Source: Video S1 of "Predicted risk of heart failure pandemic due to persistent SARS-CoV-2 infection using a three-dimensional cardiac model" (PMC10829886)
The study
The authors build three-dimensional cardiac microtissues from human iPS cells (line 201B6), containing cardiomyocytes, vascular endothelial cells and vascular mural cells. Cells are grown into sheets, detached, reattached to Matrigel-coated dishes and kept on a rocker. The study uses them to ask how SARS-CoV-2 infection and low oxygen affect heart tissue, with tissue contractility measured from videos.

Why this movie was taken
It introduces the microtissue model. It is a single microscope view without separate panels. No fluorescent marker or stain is stated for it, so the brown, grey and violet tones should not be read as reporters. Whether this tissue was infected, its age in culture, the frame interval and the scale are not stated, and no clock or scale bar is seen in the frames checked.

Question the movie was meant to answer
What does the living microtissue look like, and does any part of it move or change over time; if so, where and in what pattern?

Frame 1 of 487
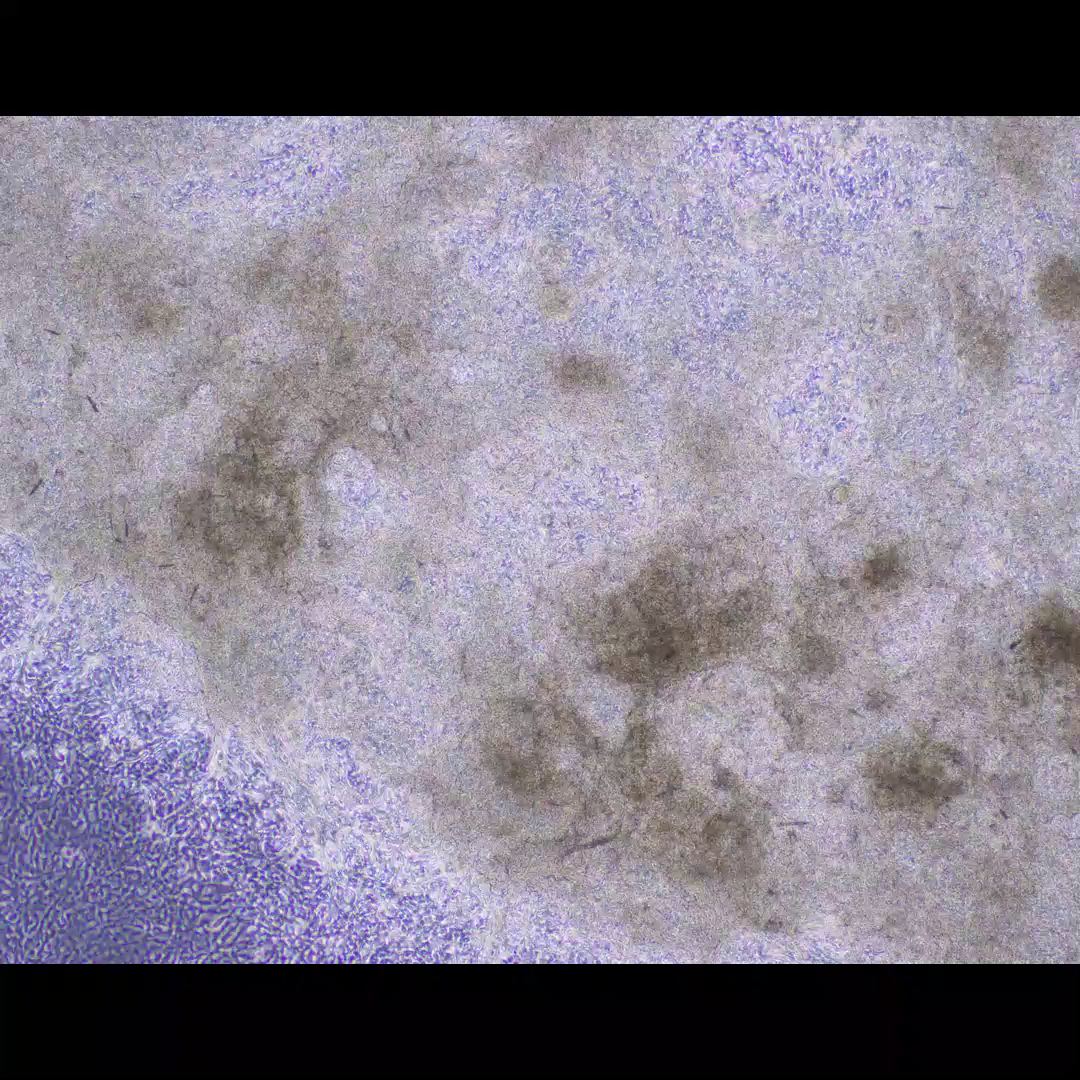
This is a small piece of engineered human heart tissue, in which iPS-derived cardiomyocytes should supply the force while endothelial and mural cells add vascular and supporting components. In cardiac tissue generally, an action potential spreads through gap junctions, calcium enters and is released from the sarcoplasmic reticulum, and the sarcomeres shorten. Well-coupled cells therefore contract nearly together, and matrix and neighbouring cells carry the pull into passive regions. The movie can test whether this tissue beats, and whether it does so as one sheet or as separate patches.

At this moment the tissue is a continuous but uneven layer attached to its dish. Dense patches that pass little light, some merged and some isolated, probably mark places where cells are piled up or the sheet has folded or compacted. Between them lie thinner, more translucent areas. Along one flank the tissue gives way to a finely textured, apparently thinner zone of packed small profiles, perhaps cells that have spread from the reattached sheet onto the Matrigel. Without a marker, neither the dense patches nor this margin can be assigned to a cell type. One still cannot separate a relaxed tissue from a contracted one, so beating and infection status remain open.

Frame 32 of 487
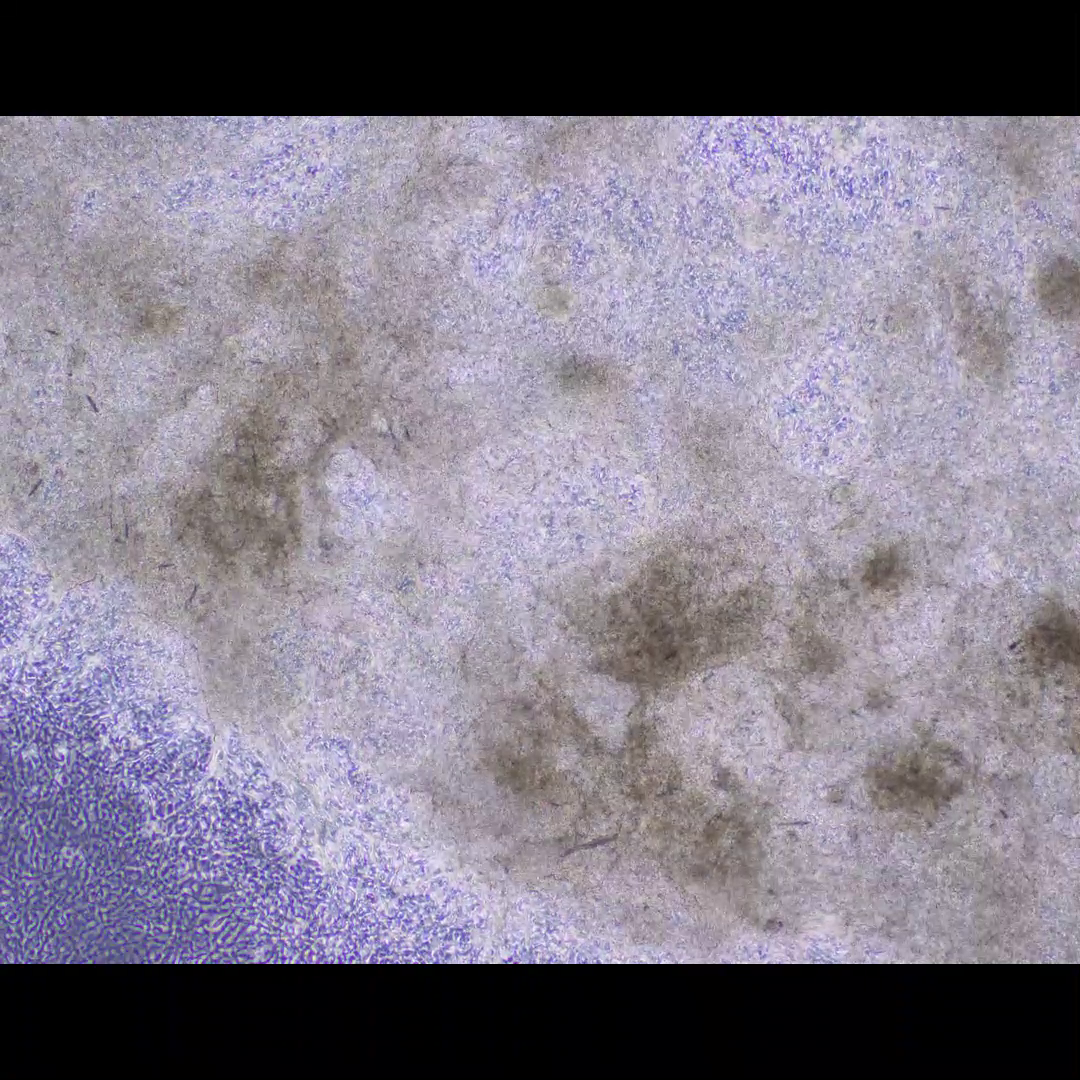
The tissue beats once and relaxes: nearly the whole sheet contracts, from about frame 8, and returns to the shape it had at the start. The tissue around and just beyond the rounded body moves first. By frames 11 to 13 the body and the isolated dense patch below it are drawn away from the large dense cluster, and the cluster and lower patches follow within two to four frames, with smaller shifts. Around frames 21 to 23 the body and patch swing past rest toward the cluster, and the sheet is almost still by frame 32. The border with the thinner flank is tugged toward the sheet, while the flank's interior stays put.

A quick pull with full return fits cardiomyocytes contracting together, probably as an action potential spreads through gap junctions, and not migration or lasting compaction. The reversal suggests that shortening is staggered: cells near the body pull first, and cells toward the middle of the sheet then pull the other way. The still flank may lack cardiomyocytes or be firmly anchored. One beat gives no rhythm.

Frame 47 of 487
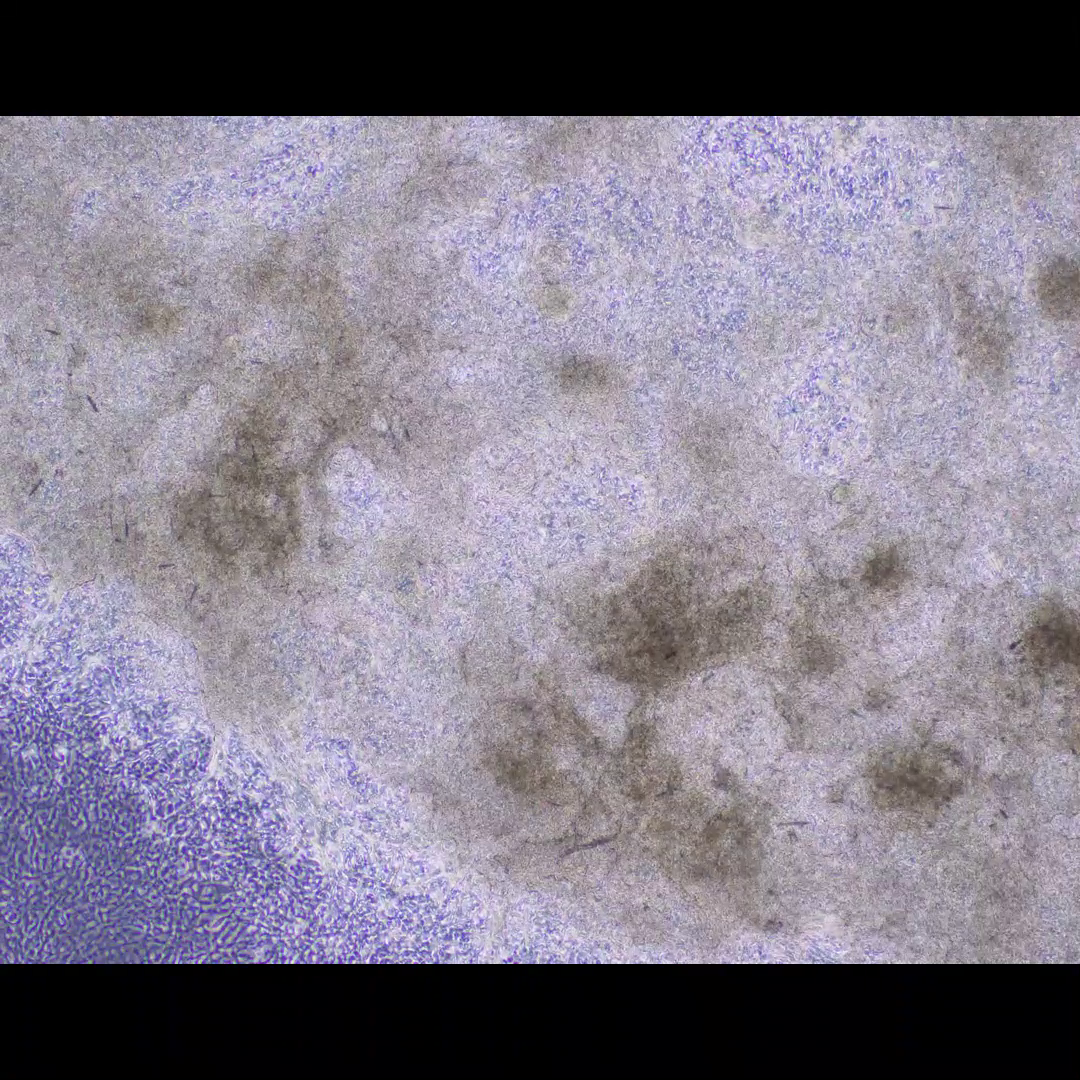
The tissue rests after its beat. The rounded body, the isolated dense patch and the large dense cluster keep the spacing they regained, the lower patches stay put, and the border with the thinner flank has settled back. No second twitch follows anywhere in the sheet. The faint ring beside the body looks a little crisper without moving, which is more likely image compression than a change in the cells.

The full return to one shape means that matrix and neighbouring cells stored the pull elastically and gave it back. The cardiomyocytes are probably in diastole, with calcium back in the sarcoplasmic reticulum and few cross-bridges bearing force. Because the frame interval is unknown, the pause cannot be turned into a beat rate, and nothing here points to infection or injury.

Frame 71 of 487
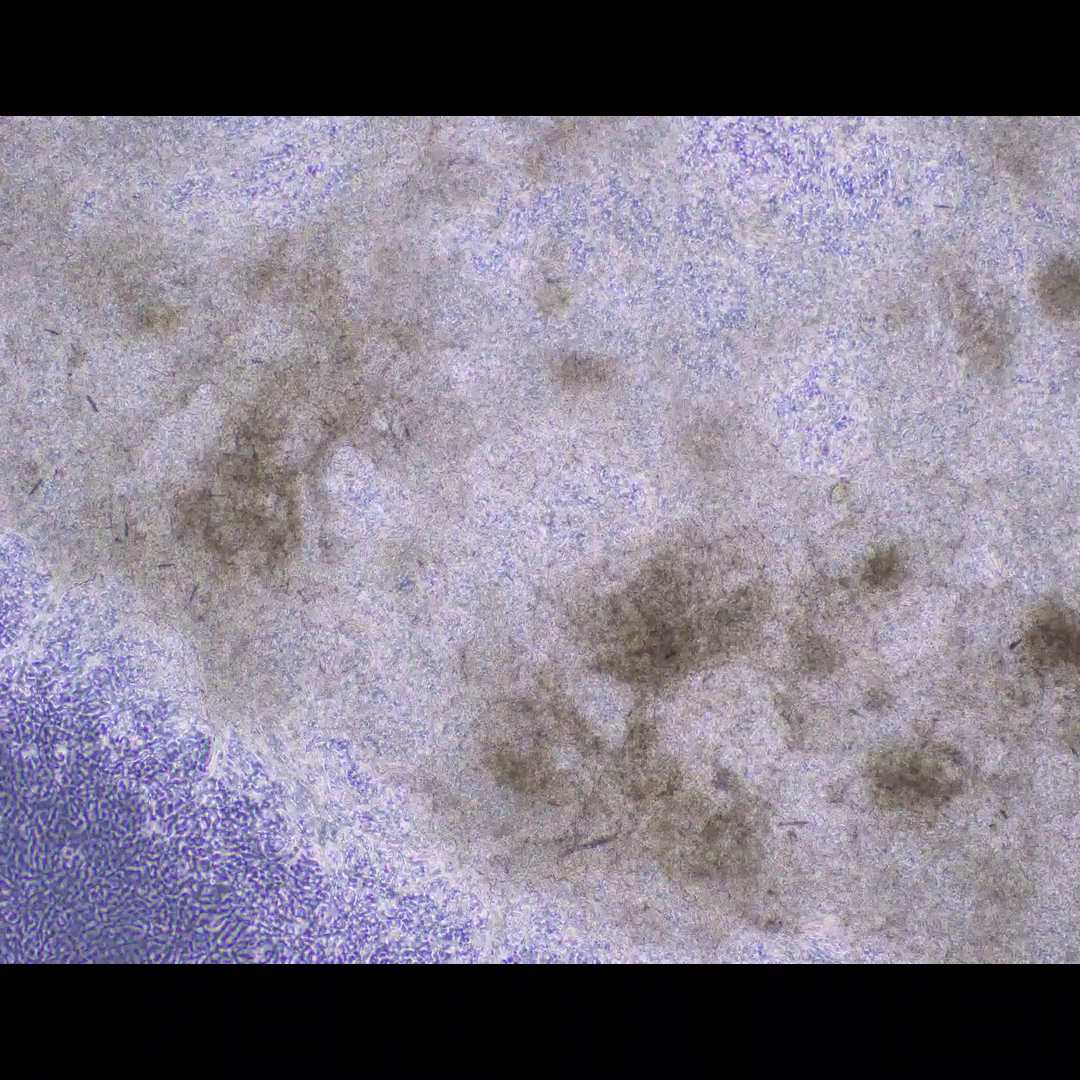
The tissue starts its second beat at the very end of this interval, after a long rest. Around frame 69 the tissue on the rounded body's side of the sheet begins to shift. By frame 71 roughly half the sheet is displaced, and the body and the isolated dense patch sit farther from the large dense cluster. The cluster has barely moved, and the lower patches and the border with the thinner flank are still at rest, so this is neither whole-dish drift nor yet a whole-sheet contraction.

The beat begins in the same region and direction as the first one, about 61 frames later. That fits a stable order of activation, with cells near the rounded body shortening first and more distant tissue not yet recruited or pulled. The order of motion need not be the order of electrical activation: in iPS-derived cardiomyocyte sheets, excitation can cross the sheet from one region while contraction starts at several sites (PMC7511828). The pacemaker may therefore lie elsewhere, perhaps outside the view.

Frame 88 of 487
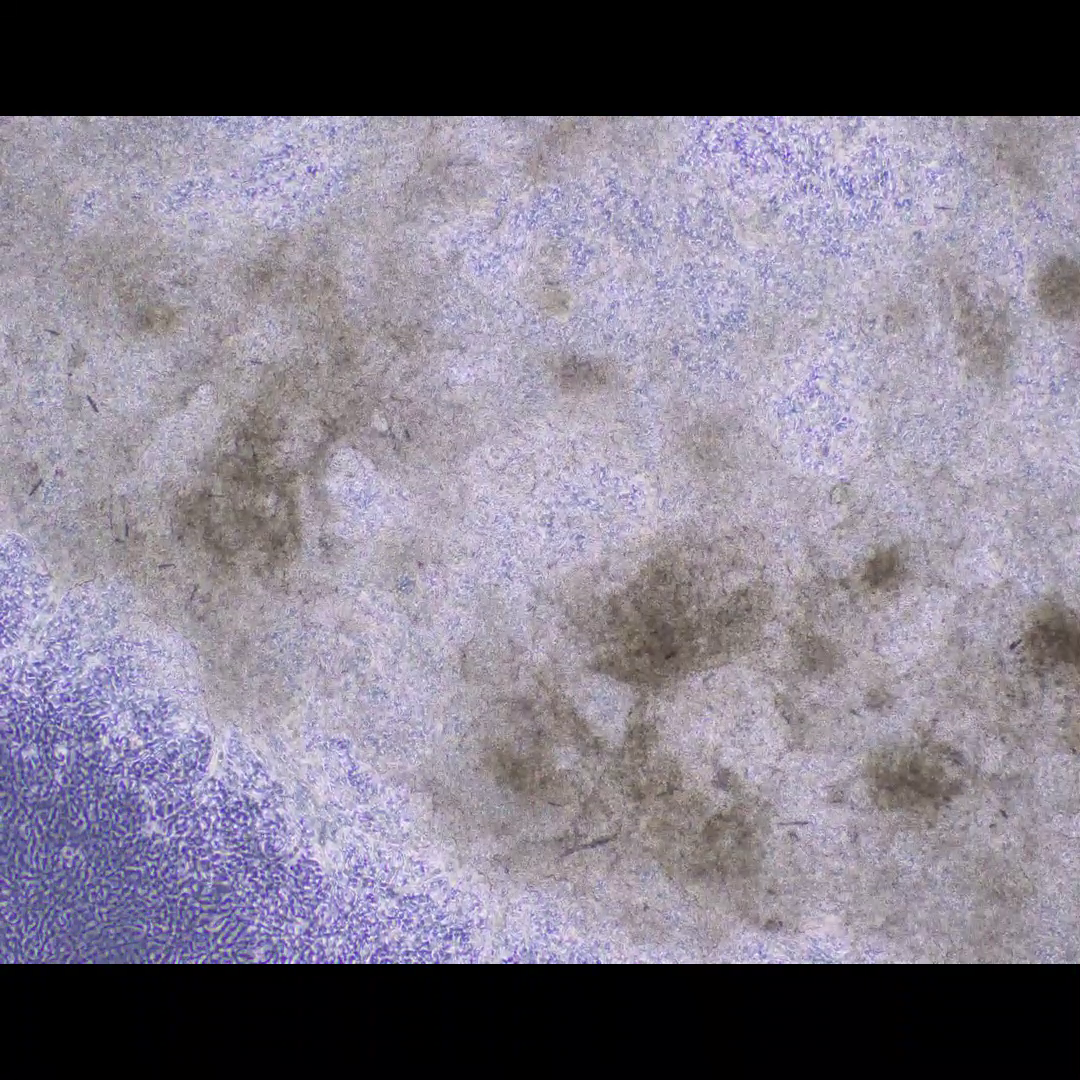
The contraction spreads across the sheet and then relaxes. By frame 74 the large dense cluster and the ring-shaped profile beyond it have joined the pull, and the border with the thinner flank is drawn inward. The isolated dense patch moves about three times as far as the cluster's core. Around frame 82 the rounded body and patch swing past rest toward the cluster, then settle, and by frame 88 the sheet is almost still. The flank's interior does not move.

The swing shows the tissue shortening in sequence. The area around and beyond the body shortens first, by almost 4 per cent, while the paler tissue between the two largest dense clusters is slightly stretched; that tissue then shortens in its turn, by almost 3 per cent. The large dense cluster lengthens slightly in the plane of view throughout, so its neighbours stretch it. It may hold few active cardiomyocytes or be too stiff to shorten. In cardiomyocytes generally, calcium re-uptake and cross-bridge detachment then let the tissue recoil.

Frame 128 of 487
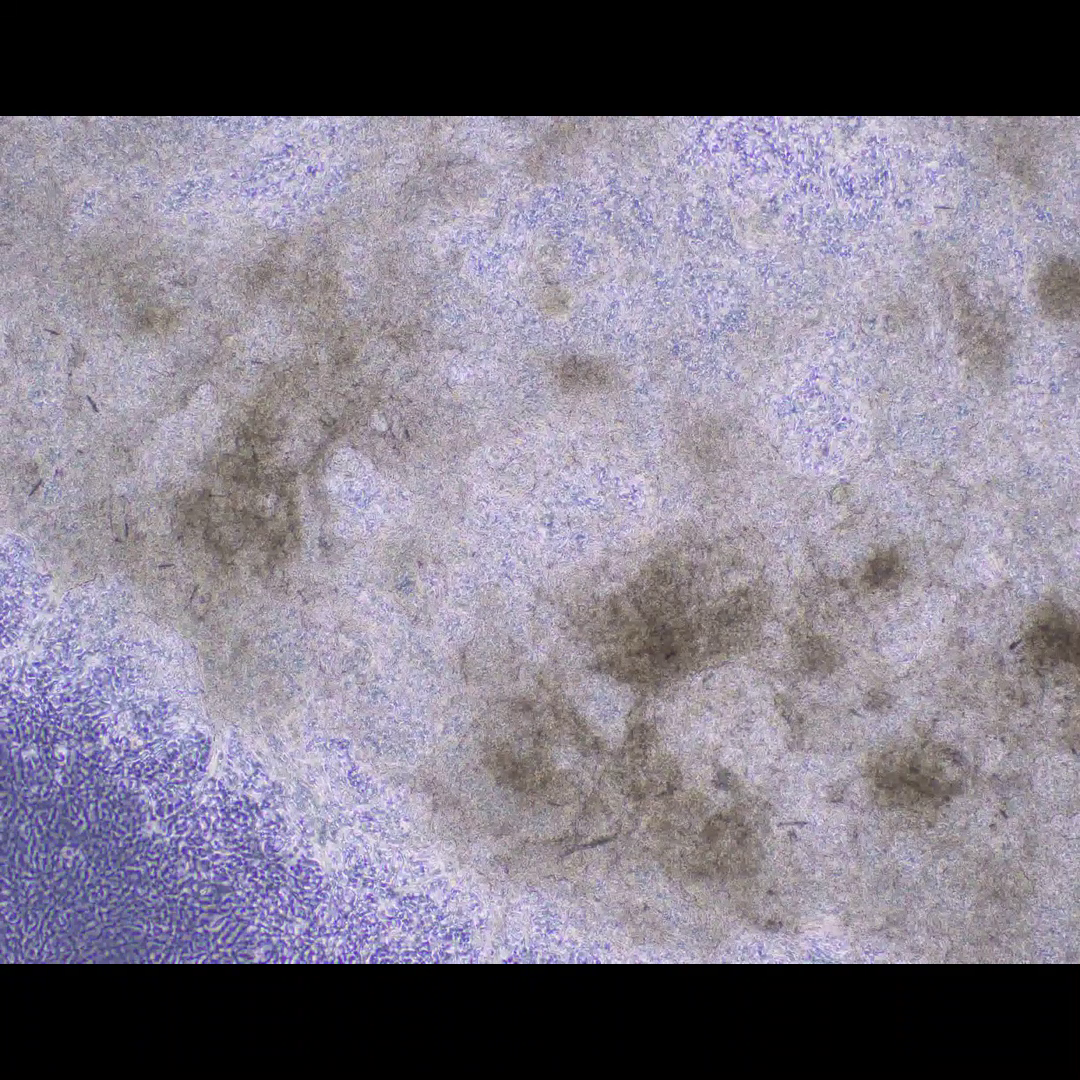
The tissue rests through almost all of this interval. A last trace of relaxation fades in the first few frames. After that the rounded body, the isolated dense patch and the large dense clusters keep their resting positions, and the border with the thinner flank neither advances nor retracts. Slight shifts in grain along the flank are no bigger than compression flicker.

The sustained return supports full relaxation, since migration or lasting compaction would have left structures displaced. The driving cardiomyocytes are probably in diastole, with low cytosolic calcium and few force-bearing cross-bridges. The rest is much longer than the pull and recovery together, so the tissue spends most of its cycle relaxed, although the unknown frame interval hides the true rate. The first two beats began about 61 frames apart; if that spacing holds, the next should start at about frame 130.

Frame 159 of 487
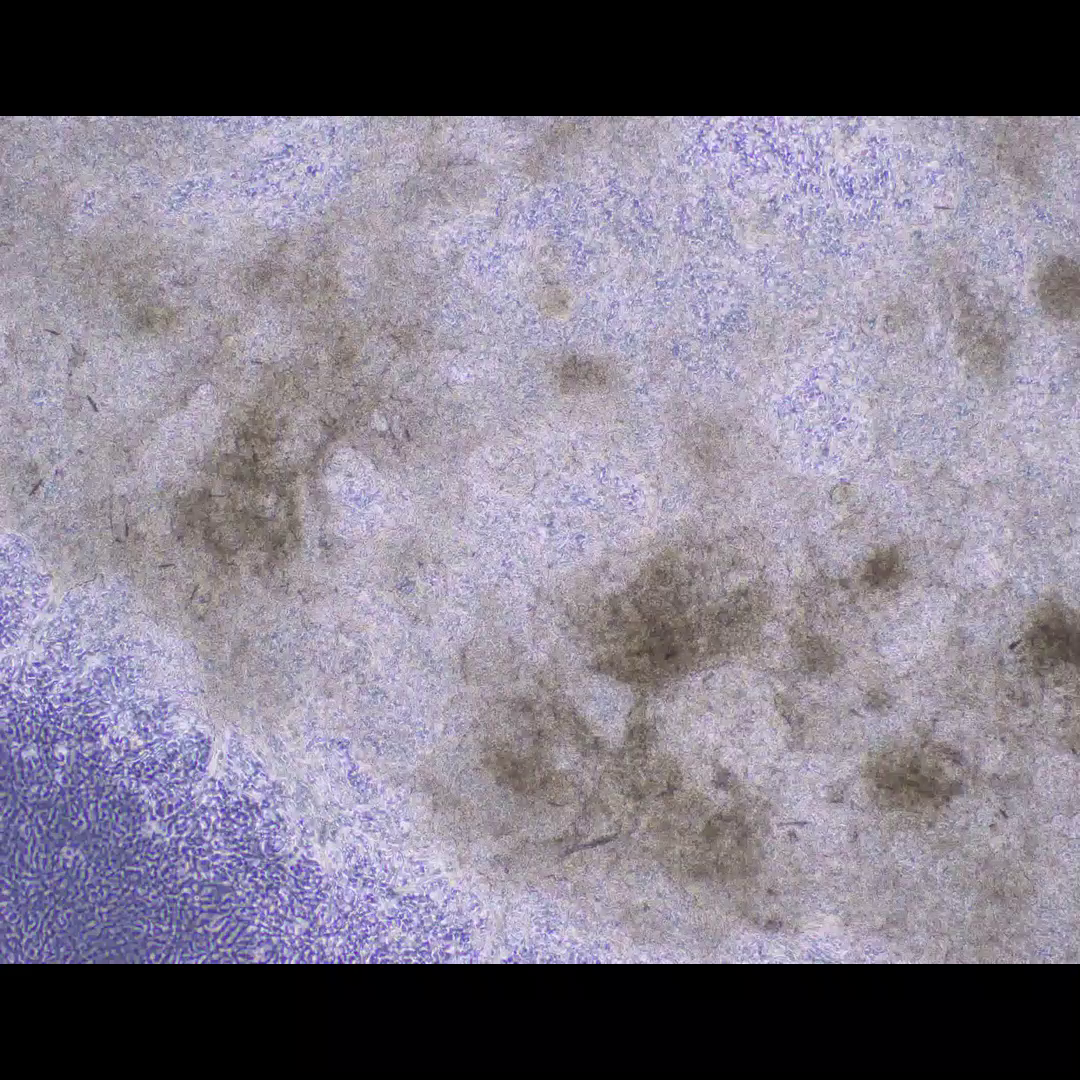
The tissue contracts again across the sheet and relaxes, starting at about frame 130 as the earlier spacing predicted. The rounded body and the isolated dense patch are pulled away from the large dense cluster first. By frame 132 the cluster and the tissue toward the flank are moving too, and the flank's border is drawn inward. Body and patch then swing toward the cluster around frames 140 to 144, and the sheet is nearly at rest by frame 149. The flank's interior stays still.

Three beats at even spacing, each returning to the same shape, make regular spontaneous beating by cardiomyocytes the best explanation. The same order of motion suggests that the wave takes the same route each time, from a focus near the body or entering from that side. Because contraction takes in almost the whole sheet, the cardiomyocytes are probably well coupled, though passive pulling through matrix adds to the spread. The still flank interior may be non-contractile or firmly anchored.

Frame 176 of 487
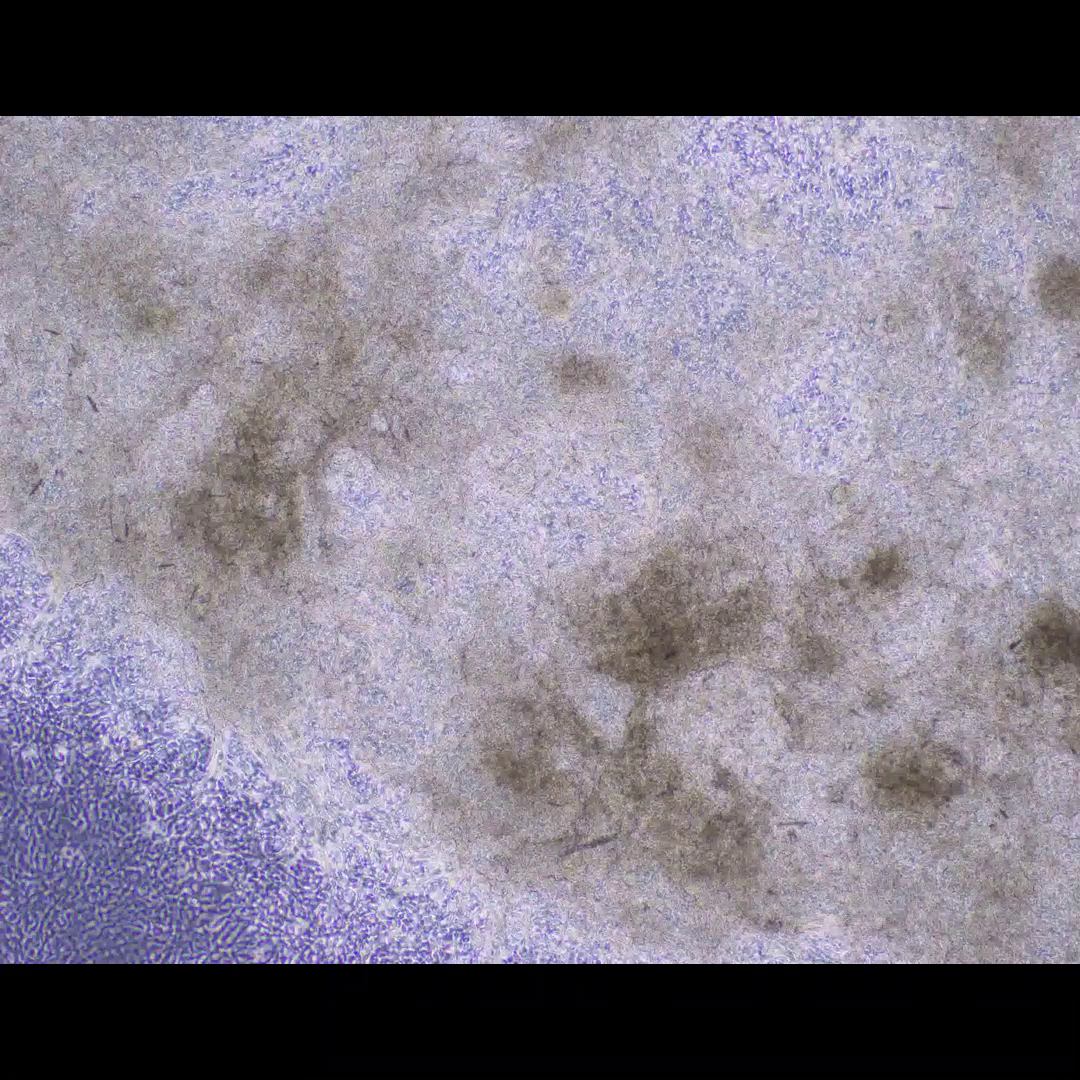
The tissue is at rest between contractions. The rounded body and the isolated dense patch below it keep the positions they regained after the last pull, the large dense cluster holds its spacing, and the packed cells along the flank keep their arrangement up to the boundary. Small differences in grain there do not build in any direction, so they are not evidence of shortening.

This pause is expected if the tissue beats at the roughly even spacing suggested so far, so it neither strengthens nor weakens that idea; another pull within the next few tens of frames would be a real test. If cardiomyocytes drive the pulls, they are probably in diastole, with their membranes drifting back toward threshold or waiting for a wave from a neighbouring pacemaker. In immature iPS-derived cardiomyocytes generally, such spontaneous depolarisation is common, but this unlabelled view cannot show voltage or calcium.

